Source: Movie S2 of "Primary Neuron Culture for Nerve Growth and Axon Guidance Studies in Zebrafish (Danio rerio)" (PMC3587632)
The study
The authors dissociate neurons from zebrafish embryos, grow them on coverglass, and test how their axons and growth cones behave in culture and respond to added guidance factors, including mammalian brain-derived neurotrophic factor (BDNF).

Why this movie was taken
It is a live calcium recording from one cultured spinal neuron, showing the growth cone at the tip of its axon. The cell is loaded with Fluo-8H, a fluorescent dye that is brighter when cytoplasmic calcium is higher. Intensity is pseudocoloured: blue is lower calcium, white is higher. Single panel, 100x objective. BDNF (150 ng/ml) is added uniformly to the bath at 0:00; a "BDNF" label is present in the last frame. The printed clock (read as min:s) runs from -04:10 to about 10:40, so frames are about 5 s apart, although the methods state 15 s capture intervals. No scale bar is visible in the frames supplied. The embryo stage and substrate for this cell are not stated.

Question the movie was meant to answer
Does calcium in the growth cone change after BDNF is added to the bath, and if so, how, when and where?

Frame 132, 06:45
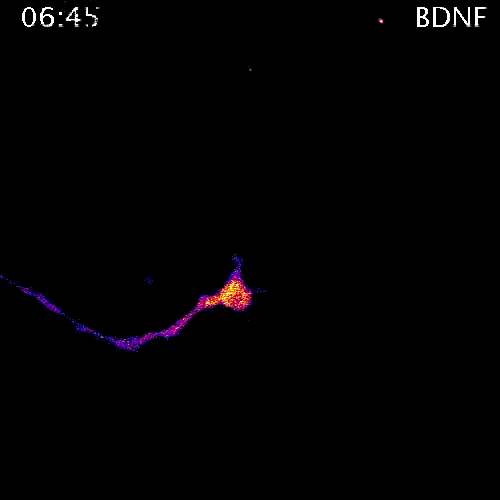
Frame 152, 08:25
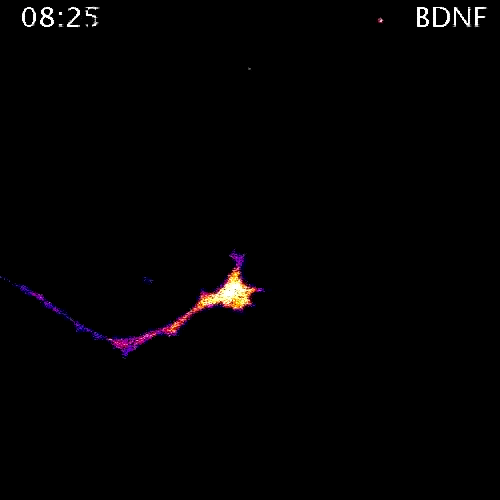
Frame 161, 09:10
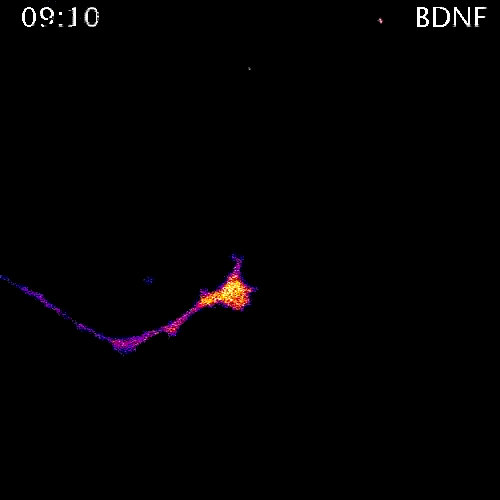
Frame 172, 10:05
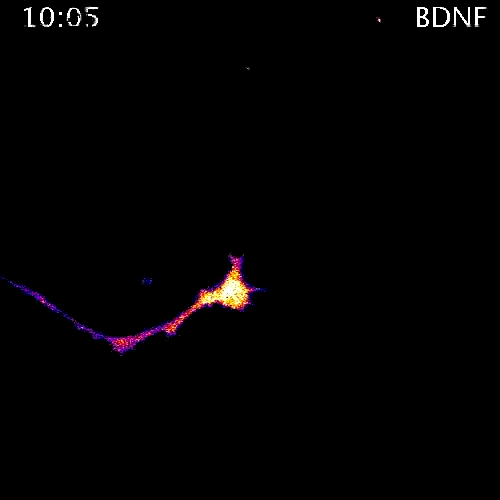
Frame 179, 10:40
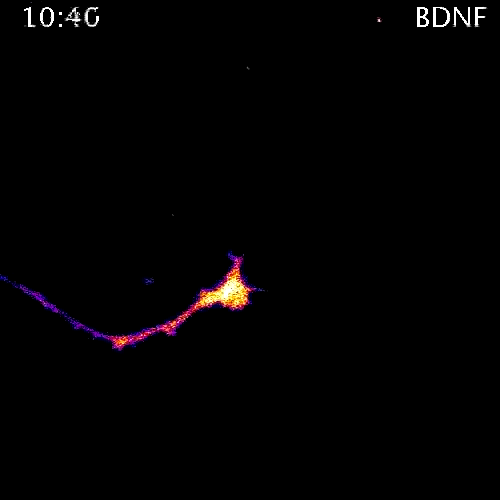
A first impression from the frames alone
Two late calcium elevations with different onsets: a one-step jump, then a ramp. Seen: Fluo-8H signal jumps within one 5 s step at 08:25 and falls back by about 09:15. It then climbs over tens of seconds to a similar saturated level at 10:05-10:20 and is partly cleared by 10:40. Outlines stay sharp and distant specks do not brighten, so focus is a weak explanation. Known: abrupt channel opening or regenerative ER release gives steep onsets, while slower entry or store refilling gives ramps. Inference: the two rises may have different triggers, or the second may be shaped by stores partly emptied in the first. BDNF as the cause is unproven, since there is one cell, no vehicle control and a long delay.

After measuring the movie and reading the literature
A calcium jump, then a slower calcium climb
In one cultured zebrafish nerve tip, calcium jumps within five seconds about eight minutes after BDNF, decays over roughly half a minute and then climbs again over about a minute; both peaks appear to be in the authors' own graph, and one cell cannot show that the two shapes have different triggers.

First, what cannot be tested: there is one cell, one jump and one ramp, with no vehicle, blocker or calcium-free recording, and the only other movie has no calcium dye. The cause of either rise is therefore open.

The rises themselves are real. Between 08:20 and 08:25 the growth-cone centre brightens by 40% in one frame and the neck by 50%, about 6.5 noise SD for the centre, and the jump is also present in pixels that never saturate. It decays with a time constant near 29 s. From 09:15 the cell climbs for about a minute to a second peak at 10:15-10:25, with no single step above 17 units against 58 in the first event. Distant specks and a nearby spot do not follow either rise, though they do expose genuine focus faults elsewhere.

Two corrections. Where the display is not saturated the second peak is higher (neck 131 v 105, farther swelling 56 v 42). And the jump is not wholly unique: of 12 one-frame rises above 13%, five are focus faults or recoveries; clean smaller jumps remain at frame 45, 30 s before BDNF, and frame 132, with frame 142 doubtful. A side caution: the step near 04:45, close to the onset the paper quotes, follows a focus fault and coincides with the specks and far axon reappearing, so part of it is refocusing.

Do a jump and a ramp mean two triggers? The data cannot tell. The farther swelling lags the cone by 5-10 s in the first event. A filter of the cone signal fitted before the ramp predicts the swelling's second peak within 1 unit of 54, but underestimates its early climb by 3-5 units in frames 165-170. Spread from the cone is enough for the peak; some local entry in the axon is not excluded, and the high overall fit (R2 0.976) is largely shared trend. Spontaneous growth-cone waves in rat neurons take 3-40 s to peak (PMC4061854), so onset speed varies within one class, although a 60 s climb is slower than that. I favour one variable system on a rising baseline (about 55%) over two triggers (about 25%).

The source's Fig. 6B plots what appears to be the same pair: a near one-sample rise near 8.75 min, a trough near 9.5 and a slower climb to about 10.7, then more rises to 20 min. The passages read say nothing about these shapes or the axon. This is a real, ordinary feature, already visible in print; only the unremarked onset contrast is left.

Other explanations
1. Two different triggers (abrupt channel opening or regenerative store release, then slower entry or store refilling), about 25%. For: step 58 v 17; second event relatively stronger in neck, filopodium and swelling; swelling ahead of prediction early in the ramp. Against: 1 event of each kind, no blocker; the second peak is predicted from the cone signal.
2. Several small jumps summing to a ramp, about 10%. For: uneven climb (frames 163, 168, 170, 172-173). Against: not separable from noise.
3. Phototoxic or dye-related calcium overload, about 15% as the cause of the whole climb, compatible with the others. For: Fig. 6B keeps climbing to 20 min; no untreated cell. Against: partial recovery after each event.
4. Focus or exposure change, under 3% for these two events. For: true focus faults occur at frames 19-20, 36 and 107 with recovery at 21-22, 37 and 108. Against: specks and spot steady here, cone preferentially brighter, outlines sharp.
5. BDNF as the cause of either rise: unproven. A smaller abrupt jump precedes it and no vehicle recording is shown; it is not excluded.

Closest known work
Nearest: PMC3587632 (opened), the source itself; Fig. 6B appears to plot both peaks with unequal rises. Left as new: only the unremarked contrast in onset and the lag into the axon, in 1 cell.
PMC4061854 (opened): spontaneous growth-cone waves in rat hippocampal neurons, 3-40 s to peak, 21-203 s long. Same kind of event with variable kinetics; differs in cell type, no factor, and a much larger amplitude criterion (>150% above baseline).
PMC5670157 (opened): mouse motoneuron growth cones, calcium spikes almost doubled 2 min after BDNF. Same idea of more transients after BDNF; differs in being spikes tied to N-type channels.
PMC3283487 (opened): Fluo-8H in Xenopus spinal growth cones, >10% rise in 4 of 6 after BDNF; passages read do not compare onsets.
PMC3907062 (opened): store-operated entry through STIM1/TRPC1 in Xenopus growth cones; makes release then entry plausible, not tested here.
PMC5364187 (abstract only): BDNF raises presynaptic calcium, peaking within 1 min, then declining.

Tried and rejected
Nearest-colour inversion gave large residuals from colour compression; replaced by luma inversion. Focus or exposure: rejected with specks and spot, measures that do catch the true faults at frames 19-20, 36 and 107. Saturation as cause of the jump: rejected with never-saturated pixels. My first claim that one filter fully accounts for the axon was narrowed: it predicts the second peak but not the early ramp. My first list of earlier jumps was narrowed to two clean and one doubtful. The axon beyond the farther swelling lies near the black clip and could not be judged.

